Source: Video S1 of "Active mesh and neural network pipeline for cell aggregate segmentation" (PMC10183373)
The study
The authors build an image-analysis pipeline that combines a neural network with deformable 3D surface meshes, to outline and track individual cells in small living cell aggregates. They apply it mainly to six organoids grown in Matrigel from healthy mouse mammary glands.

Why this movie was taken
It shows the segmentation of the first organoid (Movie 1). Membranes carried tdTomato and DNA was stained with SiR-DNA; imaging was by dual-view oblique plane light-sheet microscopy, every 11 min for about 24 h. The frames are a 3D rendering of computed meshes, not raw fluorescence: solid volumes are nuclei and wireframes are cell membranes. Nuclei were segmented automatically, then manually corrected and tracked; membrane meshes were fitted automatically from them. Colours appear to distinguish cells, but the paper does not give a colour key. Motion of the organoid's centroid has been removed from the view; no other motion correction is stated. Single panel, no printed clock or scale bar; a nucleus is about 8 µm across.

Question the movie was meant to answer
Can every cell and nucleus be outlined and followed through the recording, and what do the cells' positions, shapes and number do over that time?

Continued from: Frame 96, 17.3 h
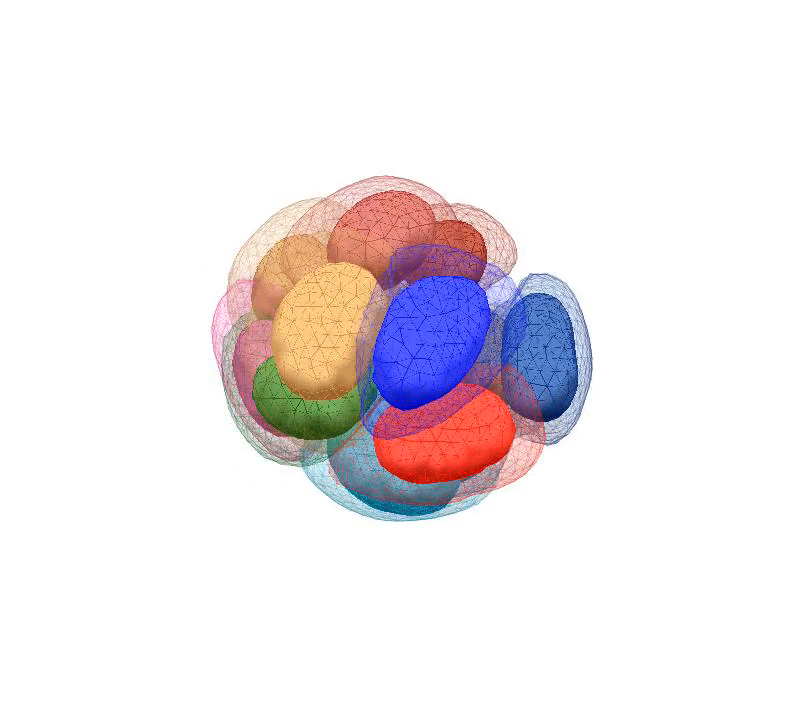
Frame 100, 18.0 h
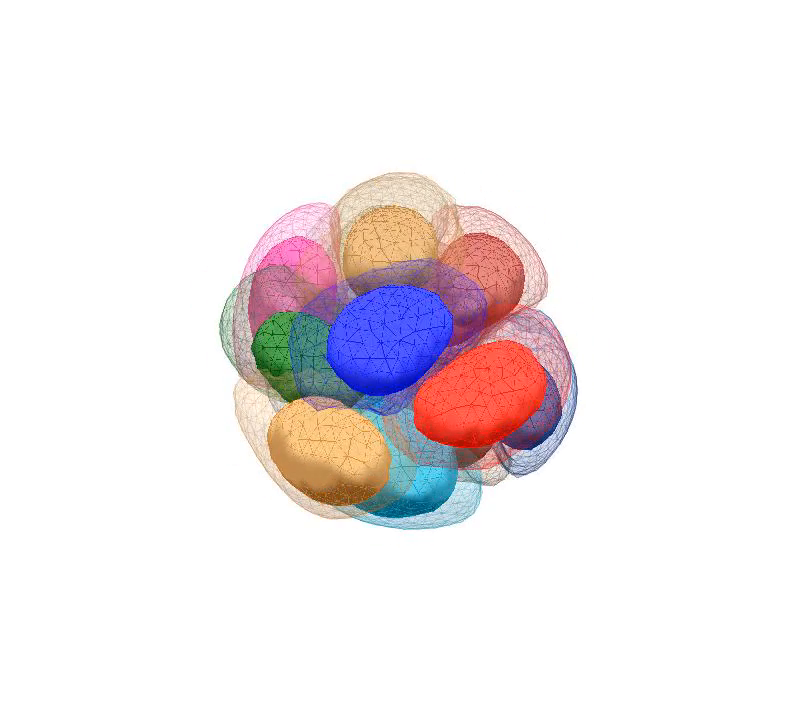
The organoid still turns only slowly, roughly 25-30° per hour: its outer cells circulate clockwise while near-face cells slip over them, so shear between cells outweighs shared rotation. Around the rim, the magenta- and green-coded cells climb, the upper tan-coded cell crosses the top, and the salmon-coded and medium-blue cells descend along the opposite flank. On the near face, the lower tan-coded nucleus sinks about 9-10 µm in 44 min, passing over the green-coded cell from above it to below. The red-coded cell opposes it: almost still until 17.6 h, it then climbs about 4 µm across the descending medium-blue cell. Its junctions probably remodel while traction on the matrix pulls it another way.

The deep-blue nucleus swings clockwise from upright to crosswise, reversing its earlier turn, as the tan-coded nucleus swings oppositely. Their separation exposes the green-coded and cyan-coded cells, not a lumen. The red-coded cell fills the cleft by the medium-blue cell, so that opening was brief. No division is visible.

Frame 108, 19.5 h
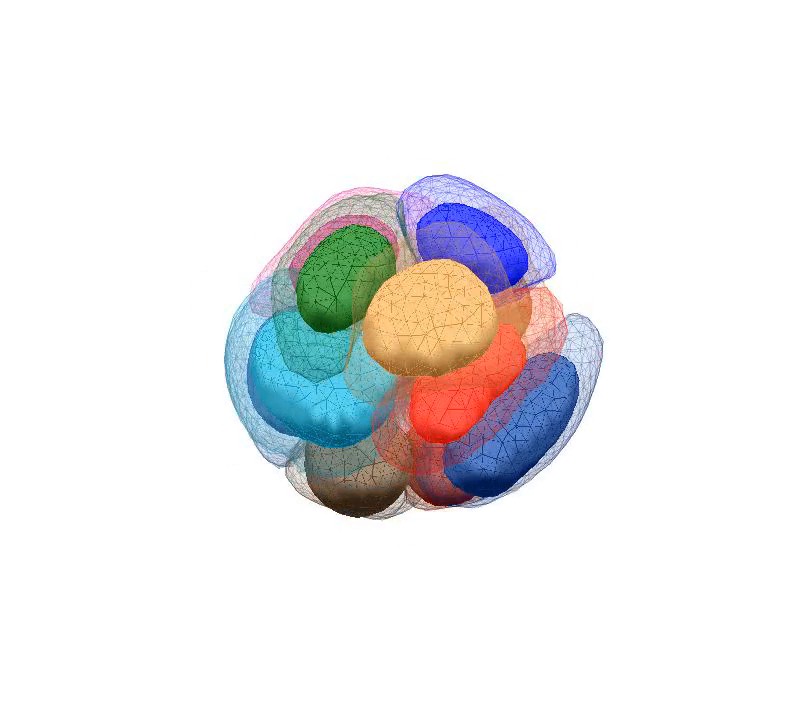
The organoid regains collective turning, about 55-60° per hour, but with its roll reversed: near-face cells now climb, and they also slide toward the red-coded cell's flank, while the clockwise swirl fades. Little changes until 18.2 h; then the lower tan-coded nucleus rises about 5 µm by 18.5 h and more slowly afterward, regaining the height it had just lost. The deep-blue cell reaches the upper edge, the brick-coded cell passes behind, and the cyan-coded cell comes up from underneath toward the flank, followed by the brown-coded cell. The cells therefore act as a coupled group again, but their summed traction has probably changed direction. Such reversals were rare, about 5%, in rotating alveoli of human mammary organoids (PMC10903482), so this younger cluster may hold its direction less firmly.

Slippage continues. The tan-coded cell wedges between the green- and deep-blue-coded cells and the red-coded one. After 19.3 h the red-coded nucleus shifts down and inward against the roll, turning steep and narrow between its tan- and medium-blue-coded neighbours. Squeezing is plausible, but overlap hides part of it, so its pinched outline is not evidence of division. Outer clefts shallow by 18.7 h, then reopen; no lumen appears.

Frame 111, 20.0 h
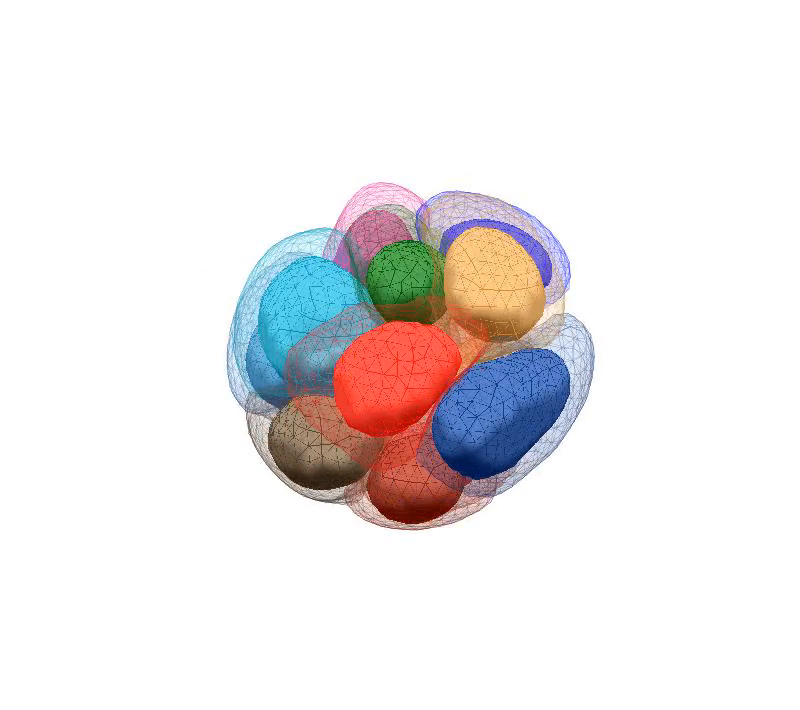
The organoid keeps its upward roll and sideways slide and regains a clockwise swirl, so the new direction of traction has probably held. The cyan-coded cell climbs one flank, the green- and tan-coded cells cross the upper face together, and the brown- and brick-coded cells sweep the opposite way below. Most nuclei shift about 4-6 µm in half an hour, slower than the early peaks. The medium-blue nucleus moves least but broadens, as expected if its flattened face is turning into view.

Contacts are also changing. By 19.6 h the red-coded cell has drawn back from the flank between the tan- and medium-blue-coded cells, and its nucleus has shortened. It then spreads across the near face, over the brown-coded cell and the deeper steel-blue and cyan-coded cells, while the tan-coded cell moves off. This looks like release from a squeeze, although turning also shortens the outline. Once uncovered, the red-coded nucleus is a single smooth oval, confirming that its pinched outline was not division. No lumen is visible.

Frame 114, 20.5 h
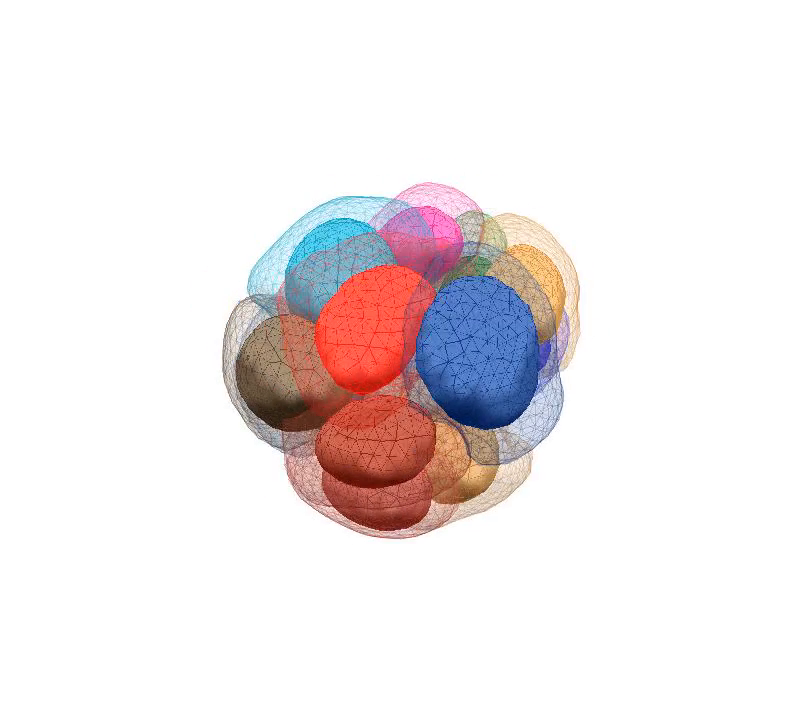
The organoid keeps its upward roll, about 60° per hour, while rim cells circulate clockwise, so the reversed traction direction has now probably lasted about two hours. The brown-coded cell climbs one flank, the cyan- and magenta-coded cells move across the top, the deep-blue-coded nucleus sinks behind the opposite flank, and the brick-coded cell slides across below. Most nuclei cover about 4-6 µm in half an hour, much as before.

Cells still slip within this turning. The medium-blue-coded cell climbs about 5 µm and spreads over the edge of the red-coded cell, screening the green- and tan-coded nuclei. Its own nucleus swings counterclockwise to upright while the red-coded one also steepens, so both turn with their shared contact, which may shear or remodel.

A second reddish nucleus appears beneath the brick-coded one from 20.2 h. It is probably a neighbour, perhaps the salmon-coded cell, rolling up from underneath as a tan-coded one does: the brick-coded nucleus does not shrink or pinch, so this is not convincing division.

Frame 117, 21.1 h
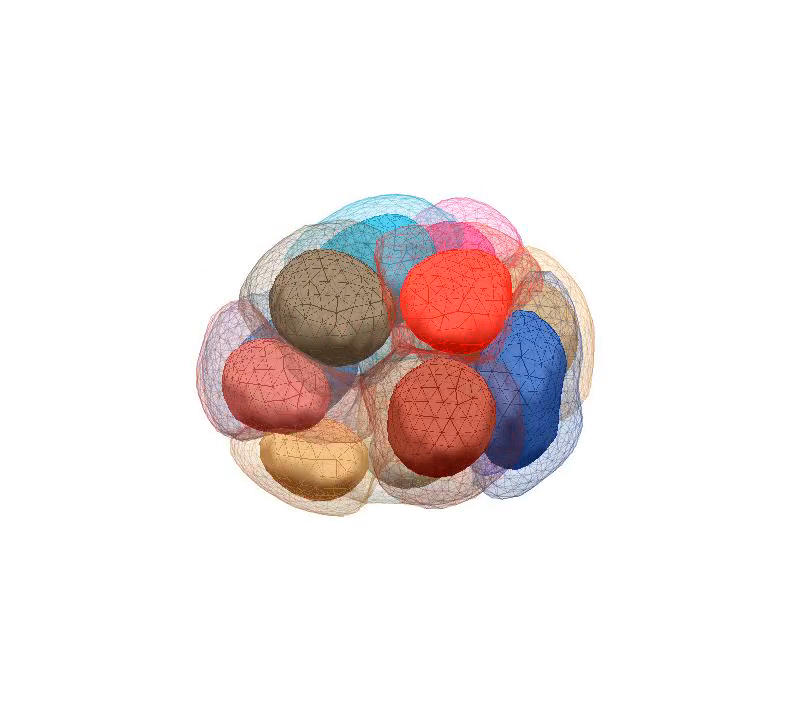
The organoid speeds up to about 95° per hour, near its early peak, as a sideways roll joins the upward roll and clockwise swirl. Near-face cells slide toward the medium-blue flank while cells underneath travel the other way and come up at the opposite flank. The salmon- and tan-coded nuclei each travel roughly 11 µm in about 33 min, with lengthening steps, as they swing from beneath toward that flank. The brown-coded cell climbs onto the near face, the red-coded nucleus crosses it by about 8 µm, and the medium-blue cell shifts outward by about 5 µm. Traction has probably become well aligned again.

The brick-coded cell moves with the near-face slide, mostly before 20.9 h, then settles beneath the red-coded cell and beside the medium-blue one. It parts from the salmon-coded cell largely because the two lie on opposite faces of the roll, so this separation does not by itself show neighbour exchange. The red-coded cell withdraws from over the brown-coded nucleus and fills out beside it.

Once uncovered, the nucleus beneath the brick-coded one is indeed the salmon-coded neighbour, full-sized with its own membrane, which rules out the suspected division. The cluster becomes wider and shorter in outline, through rearrangement or a new orientation of an uneven ball. No lumen is visible.

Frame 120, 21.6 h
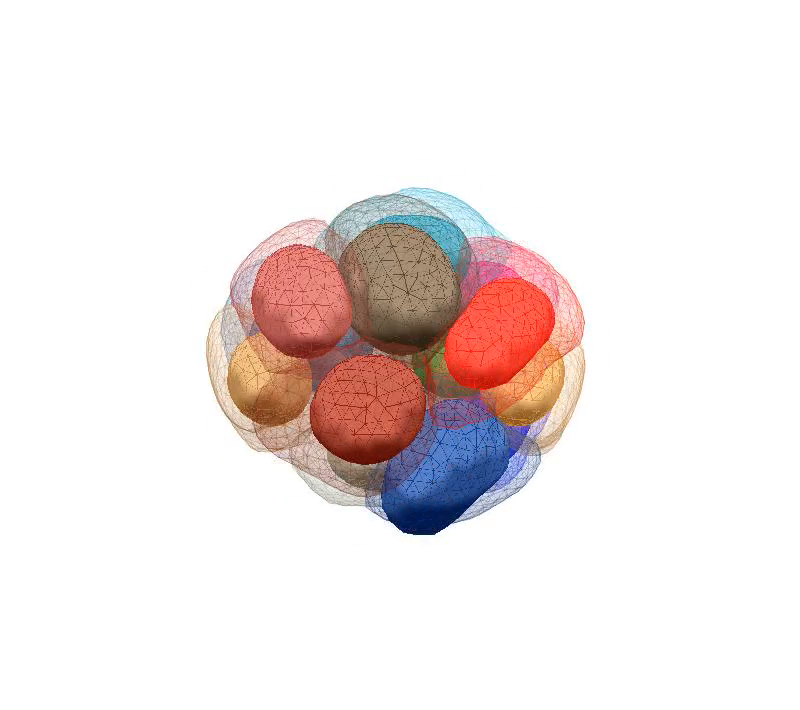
The organoid now turns mainly as a clockwise swirl about an axis through the near face, as the sideways and upward rolls fade. The salmon-coded cell and a tan-coded cell climb one flank, the brown-coded cell crosses the top, the red-coded cell sinks outward, and the medium-blue and brick-coded cells sweep beneath. These nuclei turn roughly 35-65° in 33 min, so the fast pace of the preceding roll is kept while its axis swings toward the viewer. The brick- and medium-blue-coded cells barely move before 21.3 h, then speed up and join the stream.

Some shear remains: the brick-coded cell nears the brown-coded one but parts from the red-coded cell, exposing the green-coded nucleus, not a lumen. The red-coded nucleus lengthens obliquely by 21.6 h, perhaps squeezed or seen side-on. The medium-blue nucleus protrudes past its membrane mesh, which must be a fitting error, so its bulge is not extrusion.

The cluster looks rounder again, so its widening was not lasting flattening. The tan-coded nucleus uncovered at the far flank was already partly visible; no division is seen.

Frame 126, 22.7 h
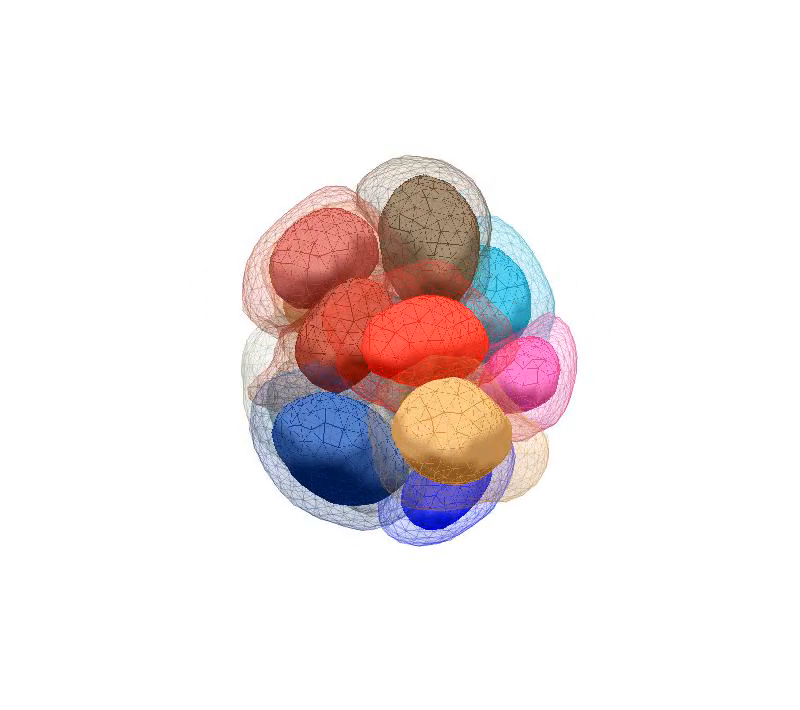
The organoid keeps swirling clockwise but slows, from nearly 90 to about 60° per hour, and an upward roll returns beneath the swirl. The cyan- and magenta-coded cells descend one flank, the medium-blue cell sweeps across below, and the brick-coded cell climbs. The medium-blue nucleus turns about 50-55° in 66 min, mostly before 22.4 h, against up to 65° in the preceding 33 min. Traction may be weakening or losing alignment.

Cells also converge and slip. The red-coded cell moves about 6 µm inward, closing on the brick-coded cell until their nuclei overlap in view and covering the green-coded one. The neighbouring tan-coded cell follows onto the near face, probably spreading contact with the medium-blue cell.

The red-coded nucleus looks waisted at 21.8 h, then smooths to a single oval by 22.2 h, so it was probably squeezed (or poorly fitted), not dividing. The medium-blue nucleus again lies inside its mesh, supporting the earlier fitting error. The cluster lengthens upward with deeper clefts, through rearrangement or a new orientation. No division or lumen is visible.

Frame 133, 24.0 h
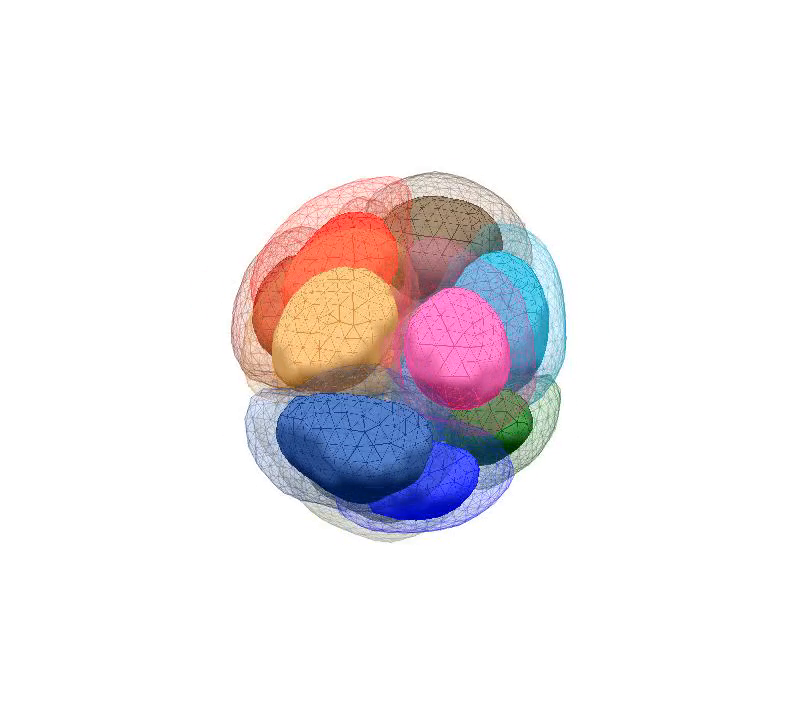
The organoid trades its clockwise swirl for an oblique roll: cells on the near face travel upward and toward the red-coded cell's flank. The tan-coded nucleus covers about 12-13 µm, some three quarters of it after 23.3 h, and the red- and magenta-coded cells also quicken. Turning dips to about 40° per hour and then rises to about 75°, so the weakening I suggested was only a lull before traction realigned. The salmon-coded cell passes behind the top while green- and cyan-coded cells come into view, as such a roll predicts.

The medium-blue cell barely shifts as the tan-coded cell leaves the deep-blue one and slides across above it, and the red-coded cell overrides the brick-coded one. Contacts there probably shear or remodel. The medium-blue nucleus lengthens to about 12 µm and dents by 23.6 h but stays single, suggesting squeezing or a fitting artefact.

The outline rounds again, so the deeper clefts were temporary. Across the day I saw persistent turning and neighbour exchange, but no convincing division, net rise in cell number or lumen: the colour-coded nuclei recognisable over the last hours are the same thirteen as at the start. One view cannot exclude hidden events.

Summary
This young mammary organoid behaves as a small, adhesive, motile cell group: thirteen epithelial cells turn together while slipping past one another. In human mammary organoids, blocking E-cadherin stops collective migration in the branches (PMC10903482). Junctional coupling and crawling on the matrix are therefore probable here, but neither is visible.

The cluster starts compact, with bulging free surfaces (0.0 h), and turns throughout, at a pace that rises and falls. Near-face nuclei turn about 40-50° per hour at first, then about 80-105° from 3 to 8.2 h, when fast nuclei cover 9-10 µm in 30-55 min. The axis keeps drifting, mixing a downward roll with a clockwise swirl (3.1-6.2 h). Turning roughly halves after 8.2 h, becomes a sideways roll (12.4-14.0 h), and is slowest at 14.0-15.3 h and 16.4-18.2 h, about 25-30° per hour, when cells move mostly relative to one another. The roll reverses after 18.2 h, turning climbs back to about 90° (20.6-21.8 h), slows, then becomes an oblique roll (24.0 h).

Clefts open and close. The outline's mean diameter creeps from about 27 to 29 µm, so cells may enlarge slightly, although orientation and packing also affect it. I saw no division or lumen.

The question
The movie answers this largely for number and position. The same thirteen colour-coded nuclei are recognisable in the opening frames and over the closing hours, with no extra nucleus appearing, so cell number holds. Most can be followed as they pass behind and return. Positions change continually through turning and neighbour exchange (3.1, 5.8, 12.4, 14.0, 16.4, 20.0 h). Nuclei vary between rounded, elongated and dented outlines, although viewing angle accounts for some of this.

One view hides deep cells, so I cannot confirm that every cell was tracked at every moment. Without raw fluorescence, outline accuracy cannot be checked. One nucleus crossed its own membrane mesh at 21.6 h, a definite fitting error.

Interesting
1. The turning wanders, nearly pauses (14.0-15.3 and 16.4-18.2 h) and reverses its roll (after 18.2 h). Alveoli of human mammary organoids instead rotate steadily, with reversals in about 5% of cases (PMC10903482), so these cells may lack a stable shared polarity and their summed traction may drift. I am fairly sure of the motion, less of the cause. Tests: compute angular velocity from the full 3D tracks, use beads in the Matrigel as a fixed reference, and inhibit myosin II or block integrins.

2. Cells slip past neighbours as they turn, as when one cell passed between two others (12.4 h) or crossed the underside against the drift (14.0 h). Slippage stands out most when shared turning is weak (16.4-18.2 h). The organoid may be fluid-like, with rapidly remodelling junctions. I am confident of slippage, not of its mechanism. Tests: subtract the best-fit rigid rotation, measure contact lifetimes from the meshes, and image or perturb E-cadherin.

3. One nucleus narrowed between neighbours (19.5 h), then became a smooth oval once uncovered (20.0 h). Crowding may reversibly deform nuclei, perhaps affecting mechanosensitive signalling. My confidence is low, because overlap and mesh fitting contribute. Tests: check raw SiR-DNA, compare 3D nuclear shape and volume with local contacts, and image lamin and YAP.

